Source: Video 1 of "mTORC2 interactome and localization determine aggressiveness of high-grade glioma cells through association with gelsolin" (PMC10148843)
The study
The authors study mTOR complex 2 (mTORC2), a kinase complex, in cultured human glioma cells, combining migration assays, cytoskeleton imaging and proteomics. They compare U87MG, a glioblastoma (grade IV) line, with H4, a low-grade glioma line. AZD8055 is a drug that inhibits mTOR kinase, and so both mTORC1 and mTORC2.

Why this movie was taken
It is a wound-healing assay, in which a gap is scratched in a cell layer and filmed. Four panels, left to right: U87 control, U87 + AZD8055 1 µM, H4 control, H4 + AZD8055 1 µM. The caption mentions only U87MG and 2.0 µM; the labels in the frames differ. Images are transmitted light (DIC), with no fluorescent marker. In the methods, cells are pretreated with mitomycin C, and filming starts right after drug addition. Horizontal lines and a printed distance (about 865 to 902 µm) mark the gap in each panel. The printed clock runs from 0 to about 16 h; 33 frames, so about 30 min apart if evenly spaced. Scale bar 200 µm.

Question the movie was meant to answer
How do the cells at the gap behave over time, and does this depend on the cell line or on the drug?

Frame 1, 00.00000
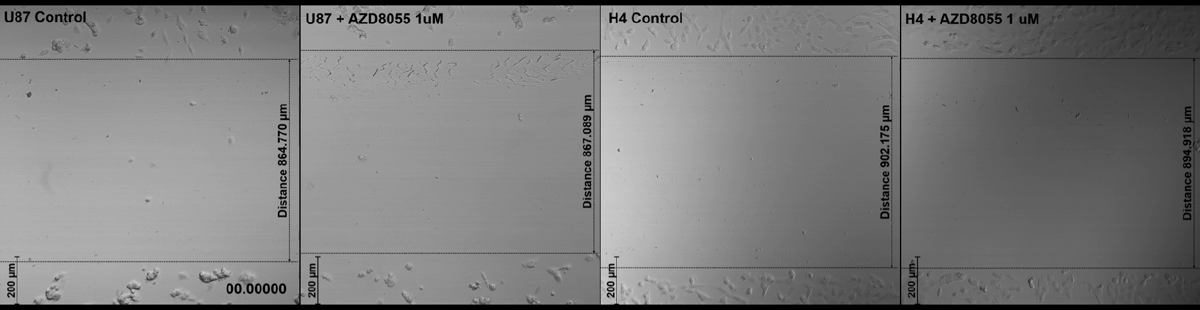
Two human glioma lines face a cell-free strip. Mitomycin C pretreatment is meant to block division, so filling should come mainly from migration if that block is complete. A cell at a free edge normally polarises: Rac- and Arp2/3-driven actin pushes a lamellipodium forward, integrins grip the substrate, and myosin pulls the rear along. In other cells, mTORC2 feeds into this machinery through AKT, PKC and Rho-family GTPases, and in glioblastoma cells another mTOR kinase inhibitor, PP242, thinned cortical actin and slowed scratch closure [PMC4489161]. AZD8055 blocks mTORC1 as well, so a drug effect here could not by itself be assigned to mTORC2.

At clock 0 the gaps are similar (865 to 902 µm) and almost empty, so no front has advanced. A few isolated compact bodies already sit hundreds of µm inside both U87 gaps; any that prove to be cells did not migrate there from the edge. The lines already differ in organisation: U87 cells sit as scattered cells and compact clumps, most obvious in the control, suggesting strong cell–cell cohesion or weak spreading, whereas H4 cells form a more even layer of individual cells. Because filming starts right after drug addition, these differences probably reflect cell line and plating rather than mTOR inhibition. Treated H4 cells lie behind the line with no clear protrusions into the gap. In U87 + AZD8055, a band of thin, low-relief streaks lies inside the upper line, probably remnants left by the scratch, which complicates measuring that edge.

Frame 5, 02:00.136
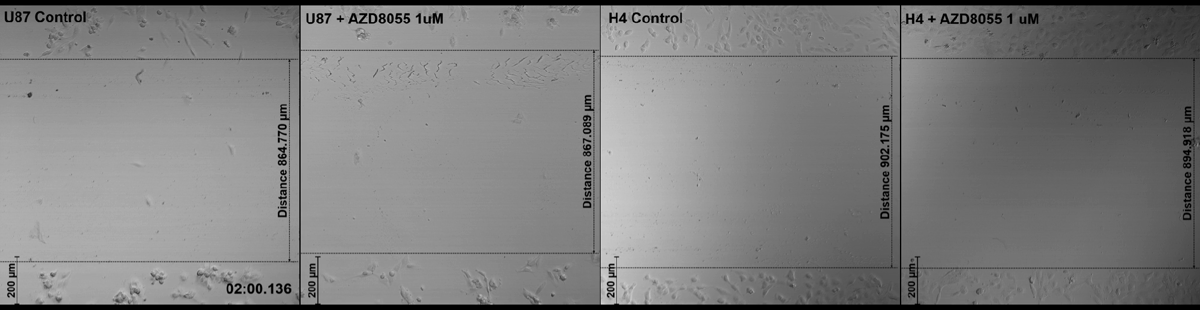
In the first two hours the cells adjust their adhesion and shape more than they invade, and all four gaps stay essentially open. At the lower edge of treated H4, rounded cells flatten within about the first hour and stay low, probably as integrin contacts mature and actin-driven spreading resumes after scratching and the medium change. Early mTOR inhibition evidently does not prevent this spreading, though a focus shift could exaggerate the loss of relief. Lower-edge U87 clumps become more irregular with or without drug, suggesting that cells are loosening or spreading at their margins.

In U87 control, a dark curved strand crosses the upper line between about 30 and 90 min, then comes to rest against a speck that was already there at clock 0. A loose strand or cell fragment carried by the medium and caught on this speck explains that better than crawling. A thin, low cell beside it is the better sign of motility: it straddled the upper line at clock 0 and lengthens its process into the gap from about 15 to 35 µm. The band in treated U87 barely changes shape or position, which favours scratch remnants over migrating cells. No drug effect on migration is visible yet.

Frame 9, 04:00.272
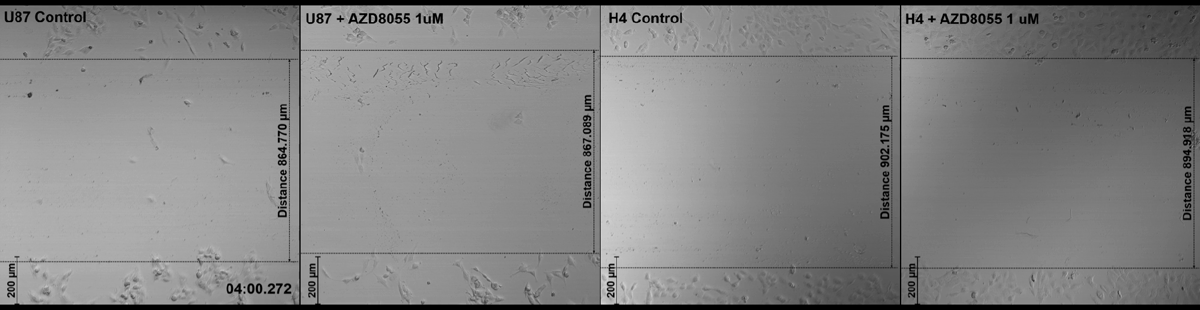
U87 cells are moving from spreading to protrusion. In U87 control, the lower-edge clumps loosen and push outward: one margin crosses the line at about 3 h and reaches roughly 60 µm past it by 4 h, while neighbouring clumps just touch it. This speed is compatible with crawling, probably as actin-driven protrusions pull on cell–cell contacts, although outward collapse of a compact clump may add to it. The thin cell at the upper edge also keeps a long process, about 50 µm, in the gap. Treated U87 cells spread and send thin processes up to about 40 µm past their lower line, but no cell body has followed, so AZD8055 has not blocked polarisation.

In H4 control, one lower-edge cell now straddles the line by about 10 µm while the rest stay behind; some flatten and others remain rounded. Treated H4 cells also stay behind or at their lines.

The dark strand inside the upper U87 line swings around the fixed speck, pointing into the gap, then along it, then back toward the edge, while its caught end does not move. That is how tethered loose material behaves in moving medium, not a crawling cell. Other objects in the gaps come and go between frames, so they are probably floating material. The treated U87 band stays fixed, again favouring remnants.

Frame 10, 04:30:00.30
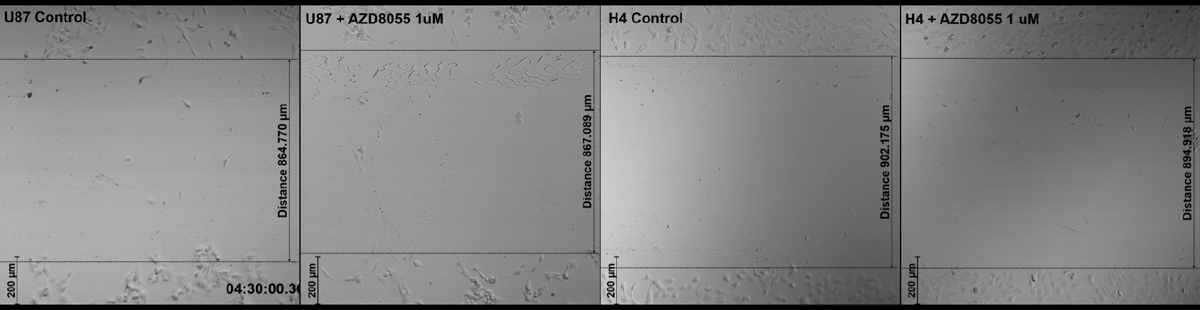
U87 control cells keep opening their clumps over this half hour, and theirs is the only front that resolvably advances. The leading clump's margin moves from about 60 to 75 µm past the lower line, and a second clump sends its first processes roughly 50 µm in, probably as cells at the rim gain traction while still touching their neighbours. Treated U87 cells keep thin processes past their lower line and one body has just reached it, so polarised shape persists under AZD8055.

Treated H4 cells just behind the lower line keep nearly the same positions and low, spread outlines, shifting by no more than about 10 µm. They are probably still remodelling their adhesions and protrusions, but 30 min is short for a slowly crawling cell, so slow migration could go unseen. Their pause is therefore not evidence of a drug effect, especially as H4 control also stays almost entirely behind its lines, where a dark tangle of loose material has settled on the lower-edge cells.

The threads in the treated H4 gap, some 50 to 80 µm long, change shape and place while nearby specks stay fixed. They are more likely loose fibres or cell debris carried by the medium than cells invading.

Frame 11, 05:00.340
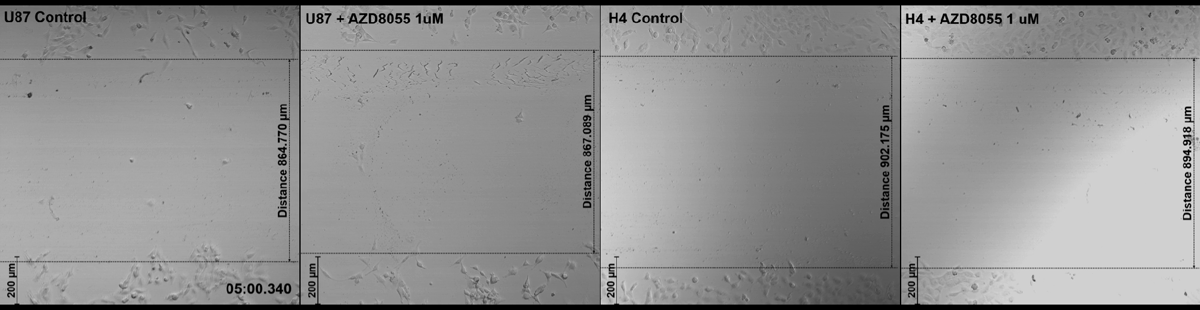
U87 control cells extend their foothold along more of the edge. The leading clump reaches about 80 µm past the lower line, and three other groups that had barely crossed now put cells or processes about 50 µm beyond it, so the advance broadens more than it deepens. Treated U87 cells make their first entry: one cell body lies roughly 35 µm past the lower line and thin processes reach a similar distance elsewhere. The band near the upper line is still fixed.

In H4 control, one lower-edge cell stretches across the line, with its front about 25 to 30 µm inside, a real but single crossing. The dark object crossing nearby is the tangle that arrived within the last hour, not a lamellipodium.

The apparent loss of treated H4 cells at the lower edge is not detachment or death: the whole panel brightens and saturates over about two thirds of that edge, while the dense objects among the cells stay in place. Protrusions can be judged only in the unsaturated third, where cells stay at the line. Behind the upper line, clusters of small round granules and rounded cells stand out more strongly. They were already present at 4 h, so the new contrast reveals them rather than causes them; some may be fragments of dying cells.

The threads in the treated H4 gap have moved or vanished while nearby specks stay put, which further supports loose material over invading cells.

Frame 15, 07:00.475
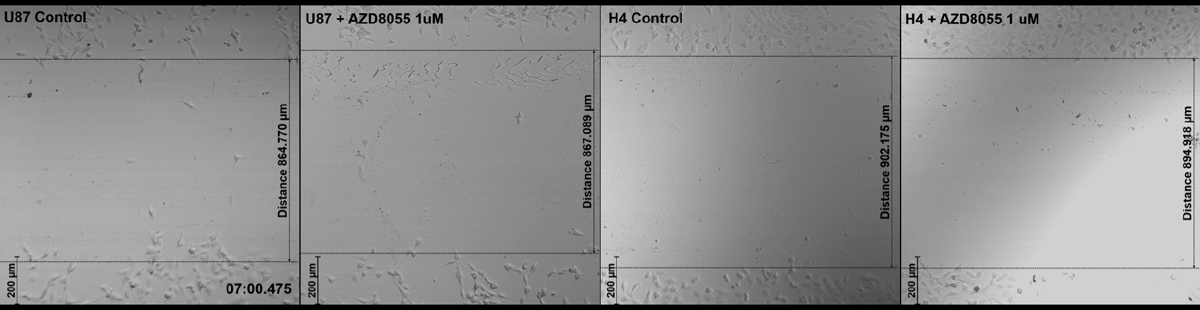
U87 control cells are now separating from their clumps and pushing into the free strip. The lower-edge front goes from about 80 µm past the line at 5 h to roughly 140 µm at 7 h, near 30 µm/h, as ragged groups and elongated single cells rather than a cohesive sheet. This probably means that traction on the substrate is starting to outcompete cell–cell adhesion. At the upper edge, the thin cell that had kept a process in the gap now has its body inside. An isolated body that has stayed roughly 210 to 260 µm past the lower line since clock 0 changes from compact to elongated nearly in place, so it is an attached cell that did not come from this front.

Treated U87 clumps also open, into branching strands of elongated cells. One cell moves from about 35 to 90 µm past the lower line in these two hours, as fast as the control front, and another holds at about 50 µm. AZD8055 has therefore not abolished crawling, although far fewer cells enter.

In H4 control, the cell that straddled the line resolves into two rounded bodies, one staying about 30 µm inside. Just behind the line, two rounded cells each split into two equal halves between 6.5 and 7 h, as dividing cells do, so the mitomycin C block looks incomplete. Treated H4 cells stay almost entirely behind the upper line; at the saturated lower edge, a few curved outlines appear, too few to tell rounding from changed contrast.

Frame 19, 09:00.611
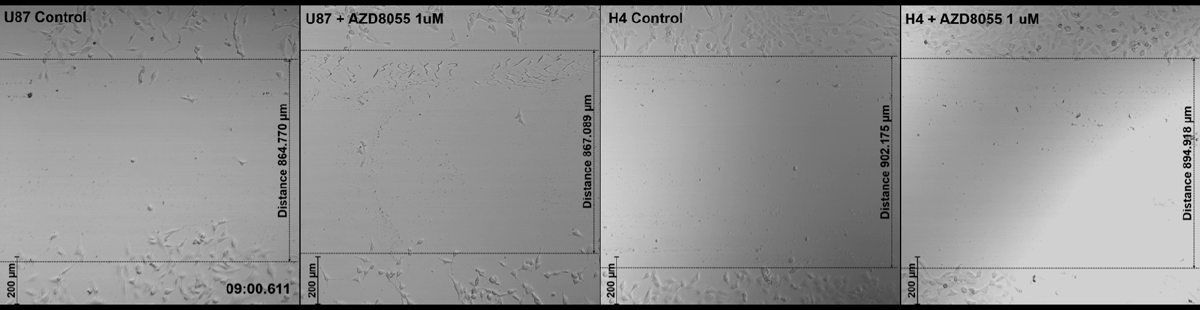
U87 control cells continue their advance, and both edges now contribute. The most advanced lower-edge cells go from about 140 to roughly 180 µm beyond the line in two hours. At about 20 µm/h this fits crawling, probably driven by repeated protrusion and rear retraction. More cells now stand behind these leaders, but spaces remain between them, so they disperse loosely rather than move as a sheet. From the upper edge, several single cells enter from about 8 h and reach roughly 50 to 100 µm.

Treated U87 cells keep elongating and rearranging their strands. The leading one reaches about 115 µm past the lower line at 8.5 h but is back near 90 µm at 9 h, and another stays near 50 µm. AZD8055 may therefore limit persistent displacement more than shape change, although sparser plating at this edge could also reduce entry.

Both H4 fronts stay close to their lines where visible. The rounded H4 control cell 30 µm inside does not move, and another cell behind the line rounds and splits in two between 7.5 and 8 h, again as in division. One compact object in the H4 control gap travels steadily along the strip at about 160 µm/h, probably too fast for crawling; drift or rolling of a loose cell is likelier. In treated H4, rounded, dense cells and small granules lie behind the upper line. Some round cells split into equal pairs and others break into several unequal spheres, so division and probable death occur together.

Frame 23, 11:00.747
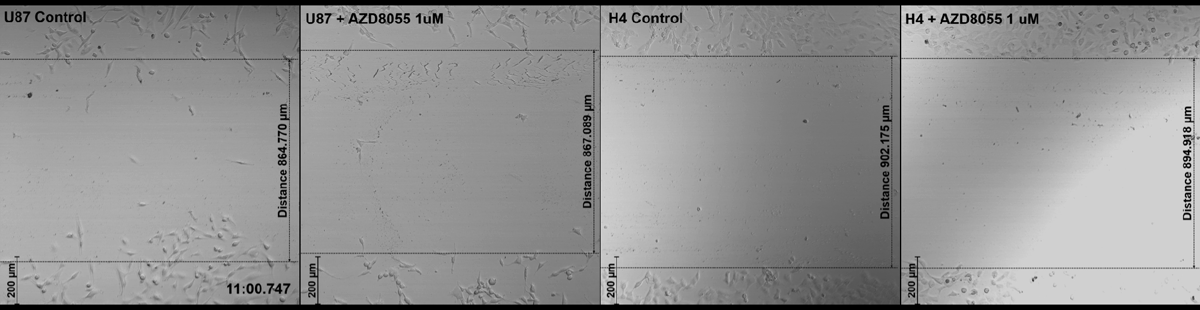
U87 control cells pause at their foremost positions while the space behind them keeps rearranging. The leading cells gain perhaps 20 µm by 9.5 h, reaching about 200 µm past the lower line, then barely progress. Behind them, a knot of rounded cells opens and individuals repeatedly extend and shorten, so motility continues without much forward persistence, probably because weak contacts leave each cell steering itself. Upper-edge cells hold at about 60 to 110 µm inside their line.

The isolated cells deep in this gap stay nearly in place while cycling between compact and spindle shapes, as expected of protrusion and contraction without net travel. About 200 µm from the upper line, one such spindle becomes two joined bodies at 9.5 h, which then move apart and spread separately. This is either a division or the parting of two touching cells.

Under AZD8055, the leading U87 cell remains near 95 µm past the lower line and few follow; at the upper edge, only one or two cells cross, by about 20 to 25 µm. Crawling is not abolished, but progress is intermittent.

The H4 control cell that has stayed round about 30 µm inside the line splits into two equal halves at 10.5 h and the pair remains there. That is the clearest sign that some cells still divide despite mitomycin C, after an unusually long rounded phase. Neither H4 front otherwise advances. A second compact object travels along the control gap in the same direction as the first, at about 240 µm/h, which strengthens passive drift over migration.

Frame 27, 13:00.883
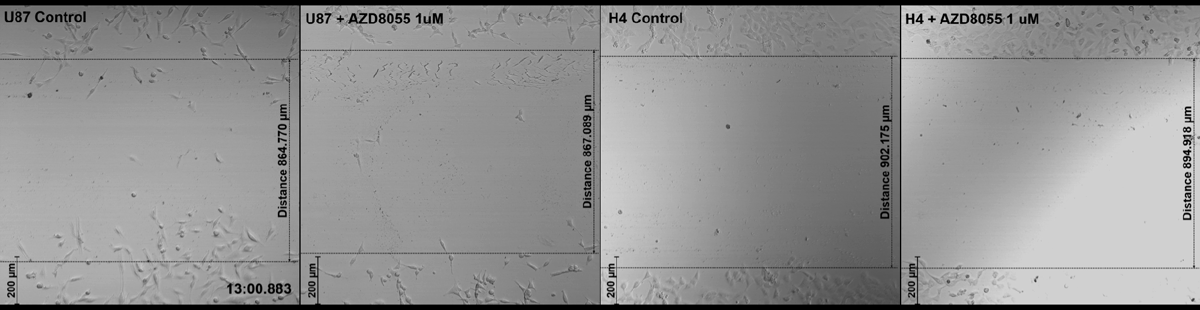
U87 control cells resume dispersal at both edges. At the upper edge, one cell that had sent a long process into the gap brings its body after it, ending about 80 µm inside by 13 h, with much of that shift in the last half hour. Extending a leader before advancing the body suggests stepwise migration, in which the protrusion anchors before myosin contraction hauls the nucleus and rear forward. At the lower edge, the foremost cells go from about 200 to 235 µm past the line, while others spread apart behind them and fill space.

Under AZD8055, the leading U87 cell moves again, from about 95 to 130 µm past its lower line, at roughly 15 to 20 µm/h, and a second elongated cell crosses and reaches about 60 µm. This is close to the control cells' speed, so the sparser entry may reflect how many cells set out more than how fast each crawls, although plating density also differs at this edge.

Neither H4 front advances visibly beyond a few cells that overlap the lines by about 20 µm, and the divided pair in the control gap flattens side by side. Most treated H4 gap objects remain fixed, so they are probably debris, while one small body drifts. Behind the treated upper line, rounded dense cells are now more numerous than at 6 to 7 h under the same lighting, so treated H4 cells are probably losing adhesion or dying. In H4 control, three compact objects now move the same way at different speeds, as drifting or rolling bodies would.

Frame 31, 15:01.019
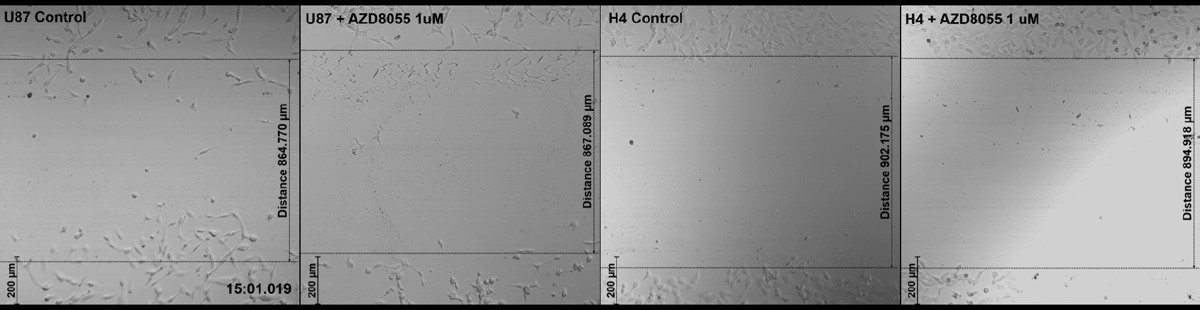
U87 control cells keep probing ahead, but gain ground only transiently. At the lower edge, a slender leader stretches from about 230 to 280 µm past the line by 14 h, then falls back to roughly 240 µm, probably because its front adhesions fail to hold against myosin tension. Nearby, a long spindle gives way to a compact body of two unequal lobes, then three. Contraction, touching cells or fragmentation fit this unequal shape better than a clean division, though division cannot be excluded. By 15 h, cells behind the leader touch end to end in branching chains, so dispersing cells can make new contacts rather than staying solitary. Upper-edge cells form a similar strand about 100 µm inside.

Under AZD8055, the leading U87 cell peaks near 145 µm and slips back to about 125 µm, while the second cell holds near 50 µm. The drug therefore leaves crawling intermittent in these cells, but control leaders also pause and retreat.

H4 cells only overlap their lines: a few control cells by about 20 to 40 µm, and single treated cells at the upper edge by about 20 to 30 µm. Rounded dense cells persist behind the treated upper line. The largest compact object in the control gap travels steadily at about 200 µm/h, consistent with drift.

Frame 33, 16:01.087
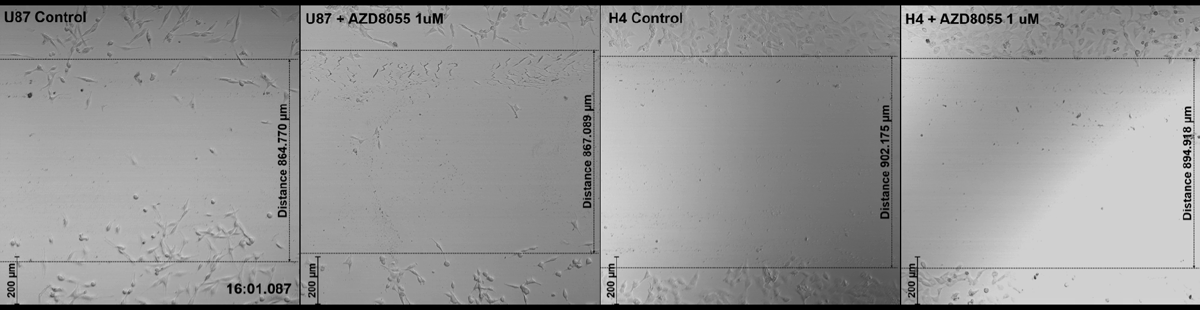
U87 control cells end the movie still dispersing as single cells and chains, with little gain at the foremost edge. About 400 µm past the lower line, a rounded isolated cell shifts some 70 µm in an hour, mostly in the first half, then flattens into a spindle. That suggests a weakly attached cell moving, perhaps partly drifting, before it re-spreads. Closer in, one cell drops its link to a chain and ends about 40 µm farther into the gap, with its tip near 265 µm, probably because its rear adhesions and cell contact gave way to contraction. Other leaders hold near 240 µm. The lobed body only rearranges without separating into two spreading daughters, so touching or fragmenting cells remain likelier than division.

Under AZD8055, isolated U87 cells inside the gap re-extend processes in place, while the lower-edge leader stays near 125 µm. Few cells have entered from either edge. Shape change thus outlasts net advance, but unequal plating at the lower edge and the streak band at the upper edge limit a firm drug conclusion.

Neither H4 front advances more than about 40 µm in 16 h, so the line difference is clearest, and a drug effect on H4 entry cannot be tested here. What does differ behind the H4 edges is cell state: the treated layer at the upper edge contains many rounded dense cells, whereas the control layer remains mostly spread. The large H4 control object leaves the field sideways at about 250 µm/h, as drift predicts.

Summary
A glioma cell enters free space by anchoring an actin-driven protrusion, pulling its body forward by myosin contraction and releasing its rear. For about 3 h the cells mainly spread and remodel their adhesions. U87 control clumps then loosen. Their lower front is about 60 µm past the line at 4 h, 140 µm at 7 h, 180 µm at 9 h and 200 µm at 11 h, so it slows from about 30 to 10 µm/h. One cell extends to about 280 µm near 14 h and falls back to about 240 µm, suggesting that protrusion outlasts firm anchorage. Upper-edge cells enter from about 8 h. U87 cells advance singly or in changing chains, probably because their contacts are weak or short-lived, and the gap stays open at 16 h. Treated U87 cells also elongate and open their clumps, but few enter; one reaches 90 µm by 7 h and about 145 µm by 14 h, then slips back. H4 cells stay within about 40 µm of their lines where visible. Several H4 cells divide, so mitomycin C did not fully block division, but those divisions filled little of the gap.

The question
The movie answers partly. The line difference between controls is clear: at 7, 13 and 16 h, U87 cells disperse into the gap while the more evenly spread H4 layer scarcely enters. In these conditions the high-grade line is therefore the more invasive of the two, though one field per line cannot tie this to grade. Fewer U87 cells enter with AZD8055, best seen at 13 and 16 h, which is compatible with inhibited migration and with the slowed scratch closure of glioblastoma cells under PP242 [PMC4489161]. Cell cover behind the lower edge was about a third lower in the treated panel at clock 0, but entry differed several-fold. Cover behind the upper edges was similar, yet control cells entered there and hardly any treated ones did; the streak band could also matter. The few treated cells that enter can crawl as fast as controls. For H4, the control barely moves and saturation hides about two thirds of the treated lower edge from 5 h, so drug sensitivity of migration is untested. Nothing here separates mTORC2 from mTORC1.

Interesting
First, treated U87 cells keep extending processes, and their leader advances early at control speed, then gains little. Inhibition may spare protrusion but reduce how many cells set out, or impair adhesion turnover, rear release or persistence. Confidence is low to moderate, given one field and unequal plating. Tracking density-matched cells with labelled paxillin and actin, with RICTOR or RAPTOR knockdown, would test this and separate the complexes.

Second, U87 control cells leave clumps yet later touch end to end in chains, so contacts may be dynamic rather than lost. Dispersal is well supported; true adhesion within chains is uncertain. N-cadherin imaging, and blocking it during dispersal, would show whether chains guide or restrain migration.

Third, H4 cells beside free space divide or round rather than migrate. Control cells split at 7, 8 and 10.5 h almost in place. Behind the treated upper edge, rounded dense cells become more frequent, and some fragment, which suggests division, detachment and death together; the changed lighting and lack of a death marker keep the drug's role uncertain. H4 cells may lack sustained polarity, be held by neighbours, or need matrix the scratch removed. Sparse H4 cells, insert-made gaps, Rac sensors, and caspase and DNA-synthesis markers would distinguish these.

